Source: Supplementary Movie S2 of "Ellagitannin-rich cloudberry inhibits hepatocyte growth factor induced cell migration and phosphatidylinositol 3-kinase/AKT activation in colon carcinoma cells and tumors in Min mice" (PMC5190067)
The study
The authors grow two human colon adenocarcinoma cell lines, HT29 and HCA7, and use scattering and scratch wound assays to examine cell motility with hepatocyte growth factor (HGF, the ligand of the Met receptor), with or without an ellagitannin-rich cloudberry extract.

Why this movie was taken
It is the scattering assay for HCA7 cells treated with 40 ng/mL HGF and no cloudberry extract. Cells were seeded sparsely on fibronectin-coated dishes and grown for 48-72 h into colonies before filming. Single-panel phase-contrast view, 20x objective, no fluorescent marker; images every 5 min for 16 h (192 frames). No clock or scale bar is printed.

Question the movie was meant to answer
How do the shape, area and organisation of the cell colonies, and the contacts between cells, behave over time in the presence of HGF?

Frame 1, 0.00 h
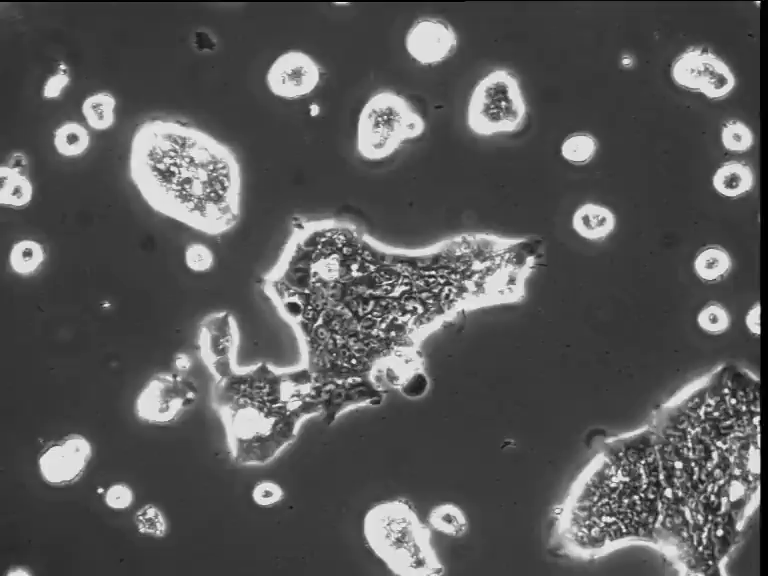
These are colonies of human colon carcinoma cells, probably HCA7, an epithelial line whose cells normally adhere to one another through cadherin-based junctions tied to actin, and to the fibronectin beneath through integrins. A colony's outline reflects the balance between cell-cell adhesion and actomyosin tension, which keep it compact, and protrusion and traction at its margin, which spread it. HGF binds the receptor tyrosine kinase Met. In other epithelia, Met signalling through Ras-MAPK, PI3K and Rac drives lamellipodia and can loosen junctions until cells scatter. The test here is whether these cells separate, or spread and move while still joined.

At the start, cohesion dominates. Nearly all cells sit in closed groups, from small round islands to two large sheets with tightly packed interiors and no obvious gaps between neighbours. The small islands are rounded with broad phase halos, so they are thick and poorly spread. The central colony instead has smooth, inward-curving edges strung between pointed corners, which suggests a contractile margin pulling between firmly anchored sites. Thin, flattened cell edges appear at a few corners, but broad lamellipodia are scarce. Brilliant lumps on the sheet are probably piled-up or rounded cells; whether these are dividing or dying cannot be told yet. No scattering response is evident.

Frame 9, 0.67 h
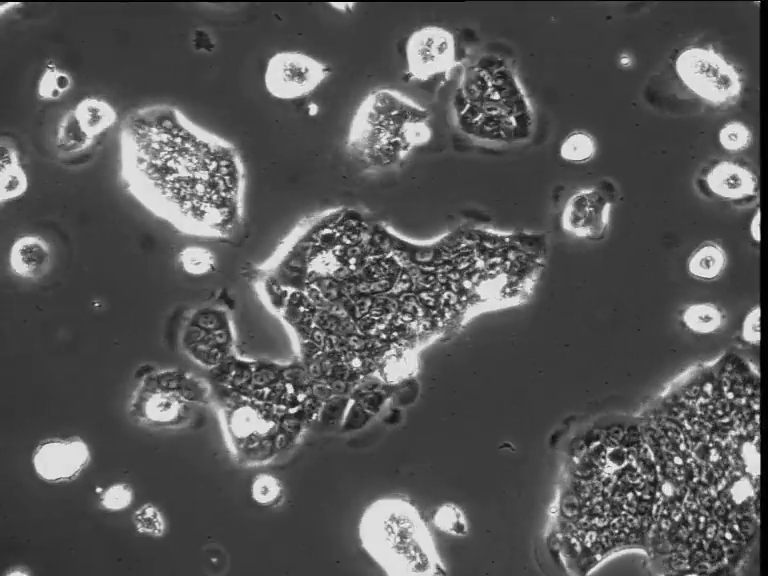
The colonies have begun to spread outward as joined groups. Little changes in the first five minutes, but by 0.25 h marginal cells are pushing out thin, dark lamellipodia, and by 0.67 h several islands have flattened. The triangular island above the central colony loses most of its halo and reveals individual cells, and its thin margin now reaches its rounded neighbour. The left lobe and lower edge of the central colony do the same. Onset within minutes fits actin polymerisation driven by existing proteins, probably Met acting through PI3K and Rac, rather than new gene expression. Without an untreated control, recovery from a medium or temperature change could also explain it.

The response is uneven: many islands stay thick and rounded, and parts of the central colony keep smooth, bright, inward-curving edges, where contractile tension probably still restrains protrusion. Cells in the flattened areas remain packed side by side, and none clearly breaks away, so this is spreading, not yet scattering.

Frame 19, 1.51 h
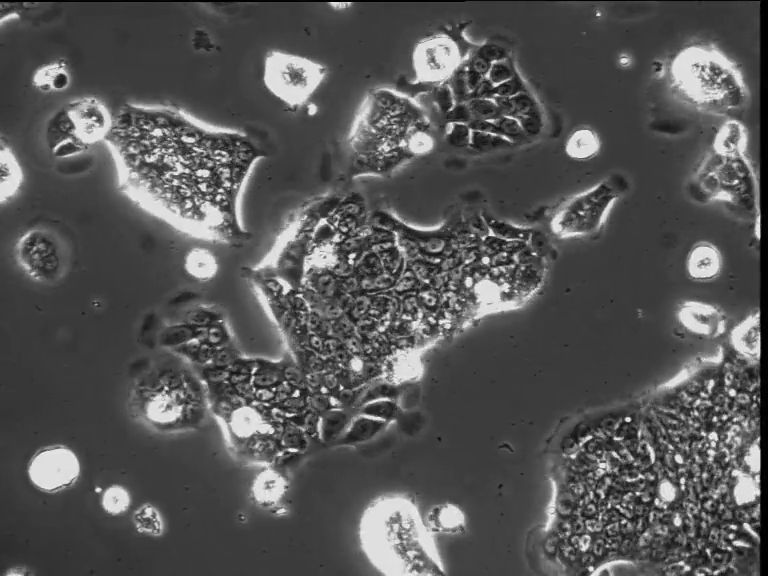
Spreading is now becoming directional, and separate islands are starting to link up. The small island off the right tip of the central colony changes from compact to spindle-shaped, mostly by 1.26 h. It holds a broad lamellipodium at its outer end while its other end and the colony tip extend thin margins toward each other until they nearly or just touch. Its inward-curved sides fit actomyosin tension between two adhesive ends, probably Rac-driven protrusion balanced by Rho-driven contraction. The larger island at upper left likewise draws out into pointed corners and reaches the small pair beside it.

Thick islands also give way at different times: one near the right edge flattens between about 0.84 and 1.09 h and meets its rounded neighbour.

In the triangular island, bright lines now outline individual cells. Junctions may be loosening there, but steeper cell edges would look the same. Its cells stay together, and no cell visibly leaves any group.

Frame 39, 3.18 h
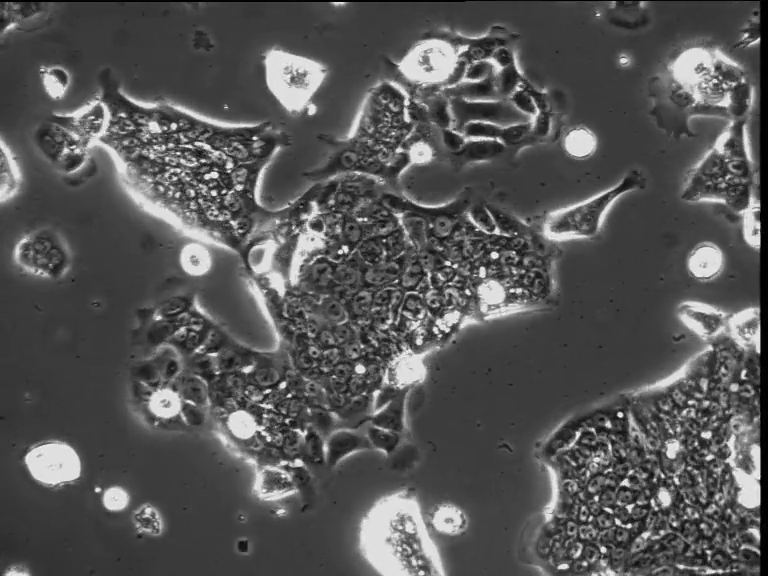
The colonies are now fusing where their protruding margins meet, while one island begins to open from within. The large upper-left island extends a corner into the central colony, and by about 2.1-2.6 h a cellular bridge joins them. The neighbouring upper island spreads down to meet the central colony too, sending a thin process sideways. Smooth, inward-curved edges between these contacts suggest that actomyosin tension is now carried across the joined groups, though stable cadherin junctions cannot be confirmed. The thick island beside the left lobe flattens and merges with it, and the upper-right island fans out a ragged lamellipodium late in the interval.

In the triangular island, cells become long and narrow, and smooth spaces appear to widen between them after about 2.6 h. This strengthens the case for junction loosening, probably from Met-driven traction pulling on weakened contacts, but some spaces could be very flat cells. Its cells remain linked at their ends; none visibly escapes.

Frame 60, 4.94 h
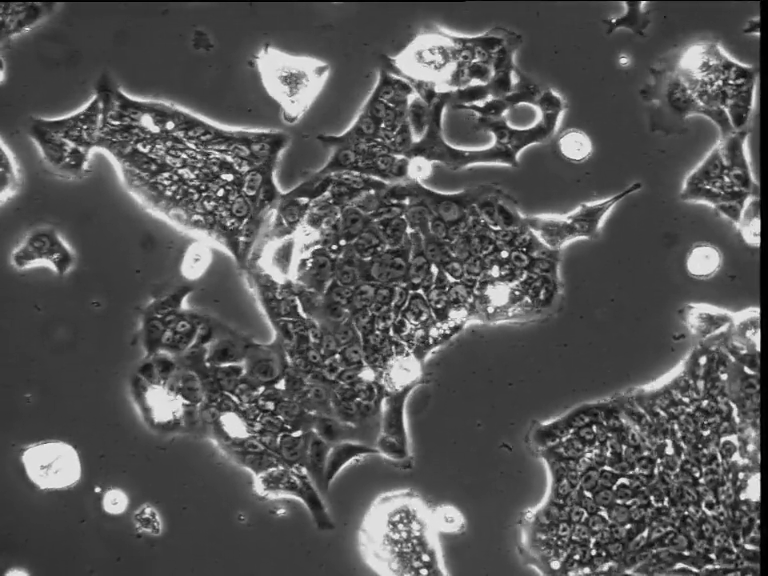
The triangular island now opens from within, yet its cells stay joined. By about 3.5 h a smooth, bright-rimmed space appears between its elongated cells, and by 4.0 h two rounded holes expose apparently bare substrate, ringed by narrow cells. This settles the earlier doubt: at least these spaces are real gaps. The fast opening fits retraction, with contraction tearing weakened contacts or detaching thin cell edges; the rounded rims suggest tension along the hole margin. The two holes then part ways: the larger stays nearly constant, so the junctions around it can carry the tension, while the smaller, outer one more than doubles in area between 4.0 and about 4.7 h and is already narrowing by 4.9 h.

Elsewhere, cohesion gains ground. The spindle-shaped island joins the central colony's right tip and loses the bright boundary between them, while its outer lamellipodium narrows to a thin process. The upper-left island and its small neighbours draw into one sheet with concave edges, and the small isolated island at far left becomes three-cornered. Below the left lobe, a cell extends a long process but stays attached. HGF-treated colonies are thus remodelling and merging rather than scattering.

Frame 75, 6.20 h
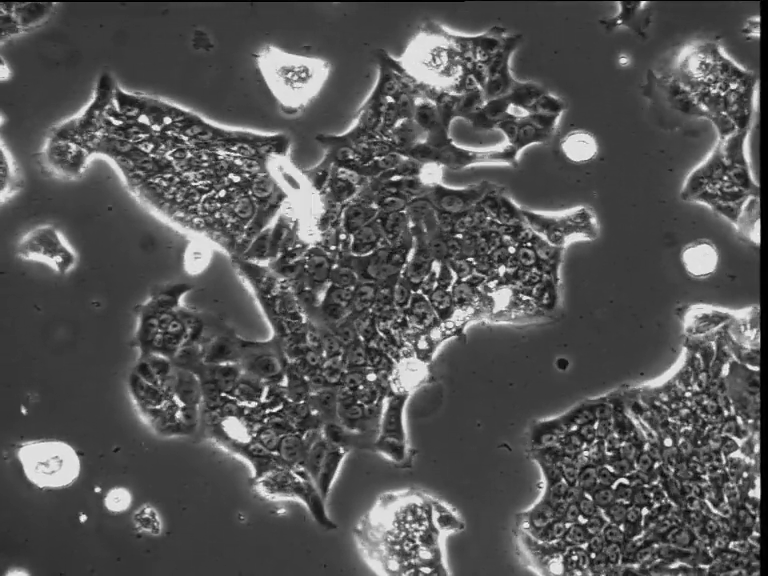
The triangular island is now closing the gaps it opened, so its junction loosening looks reversible. The round outer hole, already narrowing when the interval begins, shrinks steadily to a small angular slit, while the larger hole loses roughly half its open area but persists. Surrounding cells probably spread into the spaces and re-form contacts, although a purse-string contraction could help.

Protrusion at free edges is equally reversible, and it fails suddenly. The right tip's thin process holds until 5.53 h, then is a blunt end one frame later, at 5.61 h; the upper-left island's outermost corner likewise turns from pointed to rounded between 5.70 and 5.78 h. Recoil within five minutes fits adhesions releasing under stored actomyosin tension rather than slow withdrawal, and in both cases the cells pull toward the colony instead of leaving it.

Fusion meanwhile advances as cells fill the notch between the upper-left and central colonies. The thick mass over this seam folds and shifts between 5.78 and 6.20 h, exposing elongated cells beneath; it is probably a loosely attached aggregate dragged or released, not migrating cells. The left lobe's piled-up mass fades as individual cells become visible, consistent with spreading into the sheet.

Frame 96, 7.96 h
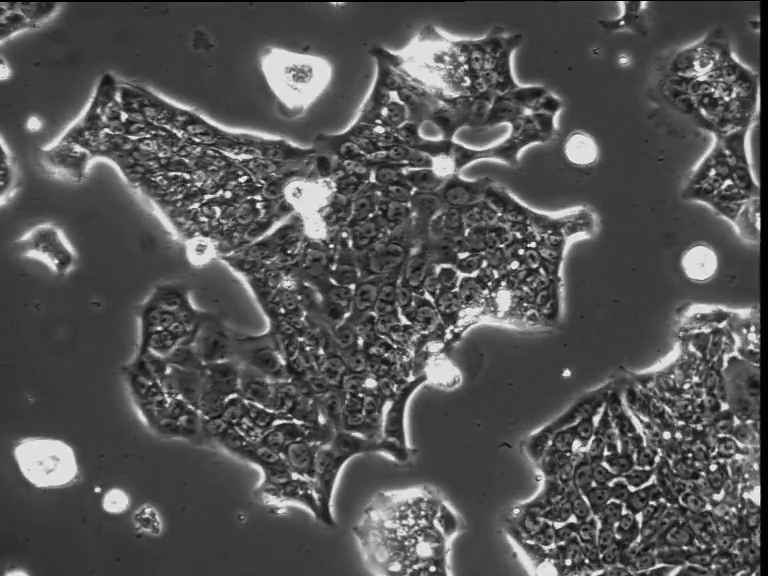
The upper-left and central colonies now complete their fusion: the rounded notch between them becomes a shallow pit by about 7.3 h and is filled by about 7.6 h, leaving one long, concave free margin. Cells probably advanced into it, then shared actomyosin tension smoothed the edge. The aggregate over this seam rounds into a compact clump by 6.53 h and stays put, which supports a loosely attached mass.

Junction loosening and repair continue together. In the triangular island the small slit shrinks to a bright dot and the larger hole narrows, but a new round hole opens beside it from about 7.7 h. Closure is therefore local: gaps turn over within the island rather than all healing.

In the large lower-right sheet, bright branching lines sharpen between cells, especially after about 7.0 h, and cells near the margin fan out. This may be Met-driven weakening of contacts, although steeper cell edges remain possible.

The upper-left outer corner extends a point again, while the island below the central colony flattens. No cell clearly migrates away alone.

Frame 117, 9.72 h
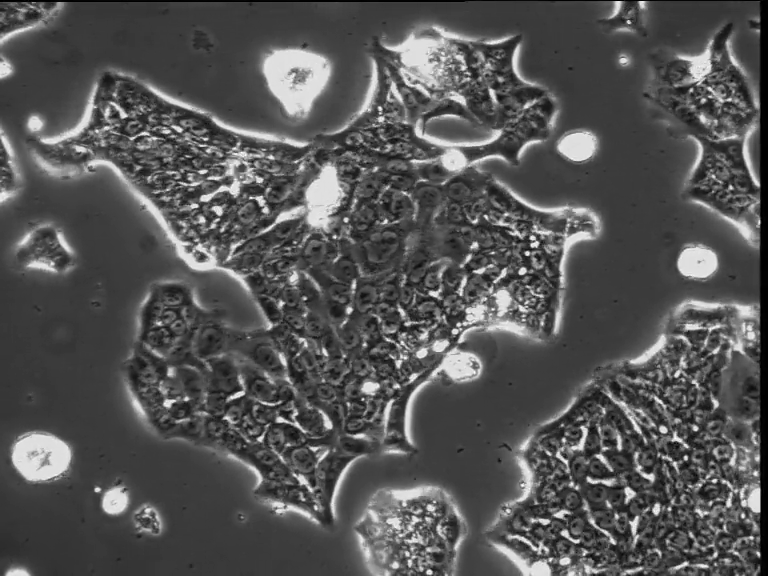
The triangular island loosens again, and more open space is gained than closed. The new small hole shrinks to a dot by about 8.8 h while the larger hole widens toward it, and by about 9.1 h the larger one has taken over that place. A thin dark strand of cell stays stretched across the junction of the two, and a thin, arched cell edge lines the upper rim. By 9.72 h the remaining hole is clearly larger than at 7.96 h. Contraction of the surrounding cells is probably pulling the last thin septum apart, while the remaining junctions keep the ring intact.

Outward protrusion stays coupled to the groups. The upper-left colony's outer corner lengthens toward the colony beyond it, the lower-right sheet pushes out a pointed corner by about 8.9 h, and the upper-right island draws up a process. The rounded cell or small cluster on the fused colony's lower margin flattens into it. It was a separate rounded island from the start of the film, with which the colony margin made contact, so this is capture of a viable neighbour, not a cell rounding up for division.

Bright spaces also appear between upper-left cells late on, possibly loosening contacts. Still no cell visibly leaves.

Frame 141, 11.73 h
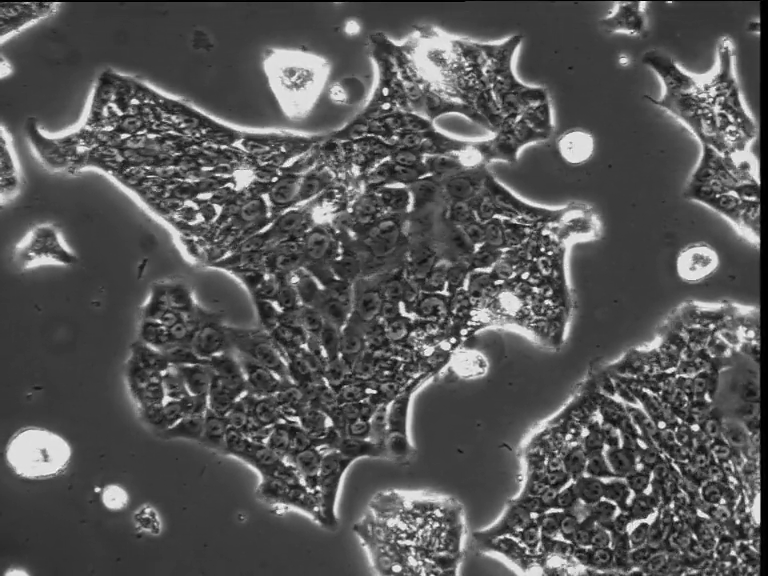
The fused colony loses its most prominent thick mass while its contacts hold. The clump over the seam gives way abruptly: it is still compact at 10.05 h, half collapsed one frame later and, by 10.22 h, replaced by a smooth round patch ringed in bright contrast and by granular strands that fade into the sheet, leaving a small bright remnant. Collapse within about ten minutes, with granular material left behind, fits death, rupture or detachment of part of the clump at least as well as its cells spreading; no viability marker separates these. The sheet beneath does not tear.

In the triangular island, the persistent hole shortens after about 10.1 h as cells fill its upper side and the stretched strand disappears, so repair currently outpaces opening. The bright spaces in the upper-left region do not spread into a tear, which weakens the case for progressive junction loosening there.

Free margins keep protruding: the lower-right sheet's corner comes up to the edge of the island below the central colony, nearly touching it, and the upper-right island becomes forked.

Beside the thick upper island, a small granular body with a smooth, dark, disc-like bulge appears between two frames, at 11.39 h, and stands apart by 11.73 h. It looks more like a dying cell with one swollen membrane bleb, shed from the island or landed from the medium, than a cell migrating out on a lamella.

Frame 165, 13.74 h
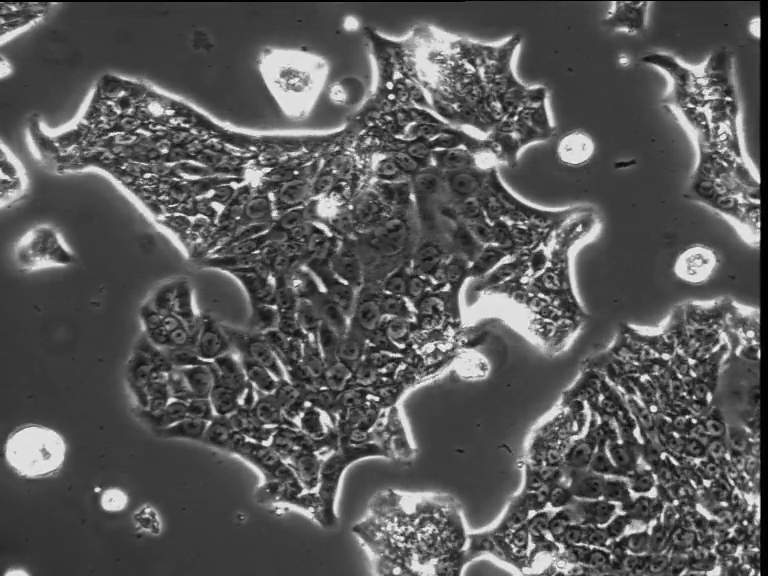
The fused colony now shows its clearest loss of cohesion, a local tear rather than scattering. On the lower side of its right lobe, the cells hold until about 12.73 h; a curved bright boundary appears one frame later, the piled-up cells draw into a thick, phase-bright ridge, and by 13.15-13.24 h a smooth, rounded gap separates part of it from its neighbours. Failure within about 25 min after hours of stability suggests actomyosin tension exceeding local cell-cell or integrin adhesion, perhaps after Met weakened both. The gap is already narrowing to a crescent by 13.4-13.7 h, so neighbouring cells re-cover it at once although the ridge stays. The lobe remains joined to the colony, its lower corner reaching toward the lower-right sheet, which probably adds traction. Death or lifting of the piled-up cells there could also contribute.

The triangular island's last large hole narrows steadily to a bright seam by 13.74 h, so repair prevails, though complete junction sealing is unproven. Fusion also advances: the lower-right sheet's corner joins the island below the central colony and broadens into a bridge. One arm of the upper-right island's fork shortens while the other persists as a curved point. The granular body beside the thick upper island has not moved, as expected of a dead or dying cell.

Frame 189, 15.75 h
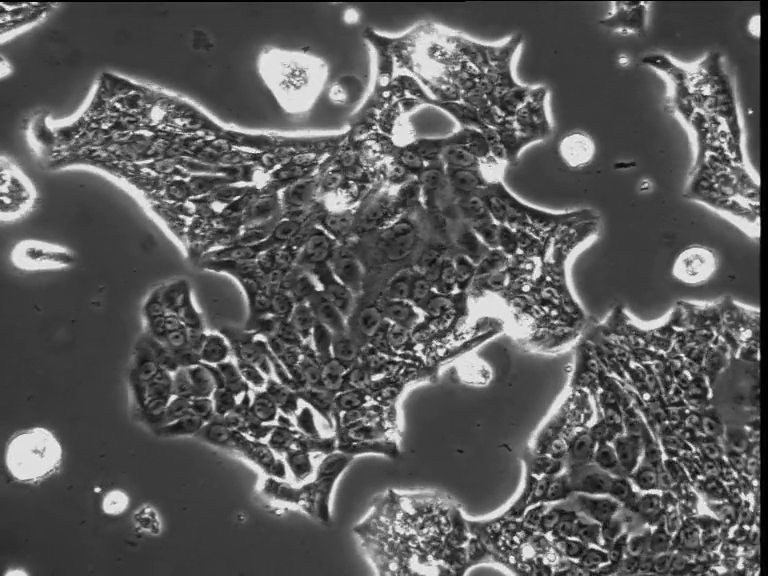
The colony repairs one tear while others open, so cohesion is still turning over late in the film. In the right lobe, a thin, dark, elongated cell or process extends from the lower margin from about 14.07 h and reaches the thick ridge. What remains of the gap beside it fills and the ridge shrinks by 15.75 h, probably as its cells re-spread and re-form contacts. The lobe's lower corner now meets the lower-right sheet.

The triangular island's repair was not lasting. Slits appear on both sides of a dark, stretched cell beside the closed seam by 14.74 h and widen by 15.41 h into a lens that this cell still spans. Between 15.50 and 15.58 h the cell lets go and recoils into a thick, phase-bright mass at one end, leaving a rounded hole. The junctions along its flanks thus fail slowly and its last attachment fails within five minutes, as expected when actomyosin tension is carried by fewer and fewer contacts. Gaps also widen in the lower left lobe.

The small far-left island recoils in a similar way, from three-cornered to teardrop between 14.32 and 14.41 h, when one anchored corner releases. No cell clearly leaves a group. Over nearly 16 h with HGF, these colonies spread, fuse and locally tear, but do not scatter; without a control, HGF's share is unproven.

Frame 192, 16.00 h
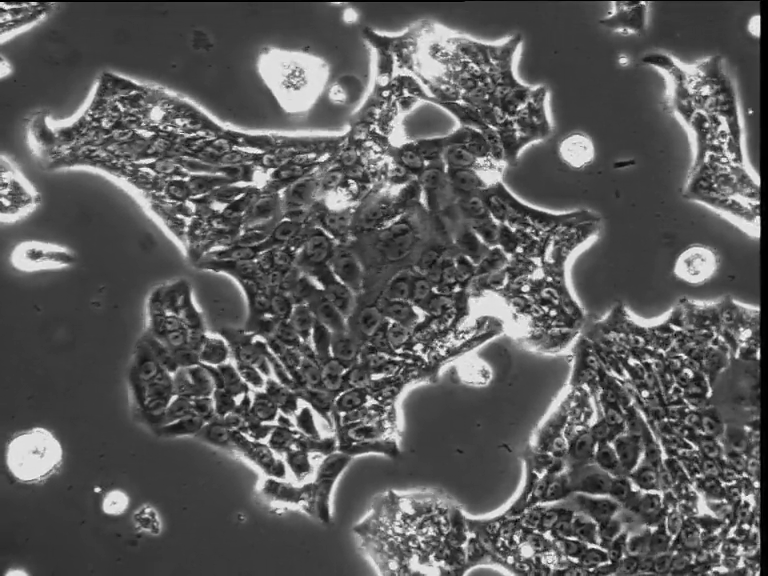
The triangular island's new hole changes little further, and the surrounding cells hold it as a closed ring. Between 15.75 and 16.00 h the hole becomes somewhat broader and more angular, reaching into the place of the recoiled cell at its rim, which thins to a bright border. That cell is probably re-spreading along the rim or being drawn into it by actomyosin tension. Slow change after so sudden an opening is expected if the remaining junctions and integrin anchors now balance the pull.

On the colony's right margin, a thick, bright cell or clump in the notch dims and turns granular; it may be flattening into the sheet, or dying, and the film ends before this can be told.

The right lobe keeps its ridge and its contact with the lower-right sheet, and the lower-left gaps hardly change. No cell leaves a group, so filming ends with local turnover of cohesion rather than scattering.

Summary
These colon carcinoma cells behave as cohesive sheets. Cell-cell junctions and integrin anchors resist actomyosin tension, while lamellipodia spread the margins. HGF probably shifts this balance through Met, although no signalling was imaged.

At 0.00 h the cells form compact, mostly thick colonies. By 0.67 h several flatten outward, which is fast enough to use existing actin machinery. Separate islands link by 3.18 h, and by 7.96 h the upper-left and central colonies form one sheet with a long concave margin. A thick clump over the seam collapses within about ten minutes after 10.05 h, by death, detachment or spreading.

The triangular island opens real holes by about 4.0 h. These shrink by 7.4 h, one reopens wider by 9.72 h and narrows to a seam by 13.74 h, and a new hole snaps open between 15.50 and 15.58 h as a stretched cell recoils. The right lobe tears at about 13.2 h, is partly re-covered within half an hour, and meets the lower-right sheet by 15.75 h. Gaps also widen in the lower left lobe. Throughout, spreading and fusion outpace separation.

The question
With HGF, colonies change from thick and rounded to flat, with pointed corners and inward-curved margins (0.00 versus 3.18 and 7.96 h). Their area roughly doubles: cells cover about 31% of the field at the start and 60% at the end, with more than half of the gain in the first 2.7 h (phase halos make these values approximate). Separate groups fall from about 23 to 11 as islands join. Contacts loosen locally, open holes and sometimes close again, but no cell is seen to scatter. The one candidate at 11.39 h looks like a dying, blebbing cell and does not move afterwards.

HT29 cells do scatter with HGF in other work [PMC4059965], and a companion film that is probably HT29 with HGF shows cells separating and rounding up, so the cohesion here may belong to this cell line. In MDCK sheets, HGF effects are attributed largely to forces transmitted across many cells [PMC5379206], which fits the tension-like arcs and recoils here, although force was not measured.

The movie answers the descriptive question clearly for shape, area and organisation, and partly for contacts, because junction proteins are unseen. It cannot show HGF's causal share without an untreated control.

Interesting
1. Islands respond unequally. Some flatten within an hour, while a few, such as the lower-left island, stay thick for 16 h. They may differ in Met activity, fibronectin adhesion, polarity or viability. The difference is clear; its cause is unknown. Phospho-Met, integrin and viability staining after filming could separate these.

2. Opening is often sudden and closing slow. Tip, corner and stretched-cell recoils each take five minutes or less (5.61, 5.78, 14.41, 15.58 h), whereas holes take one to several hours to fill. Stored tension released by failing anchors, followed by re-spreading, would explain this. I am confident of the timing, less so of the mechanism. Live E-cadherin, actin and focal-adhesion reporters, with myosin or Rac inhibition, would test it and show whether closure uses crawling or a purse string.

3. Ragged protrusive margins at 3.18 h, notably in the triangular and upper-right islands, give way to smooth arcs between pointed corners. Contractility may overtake protrusion as HGF signalling fades or adhesions mature. The shape change is clear; this explanation is a guess. Fresh HGF, Met inhibition midway, traction microscopy and laser cutting of the arcs could test it.

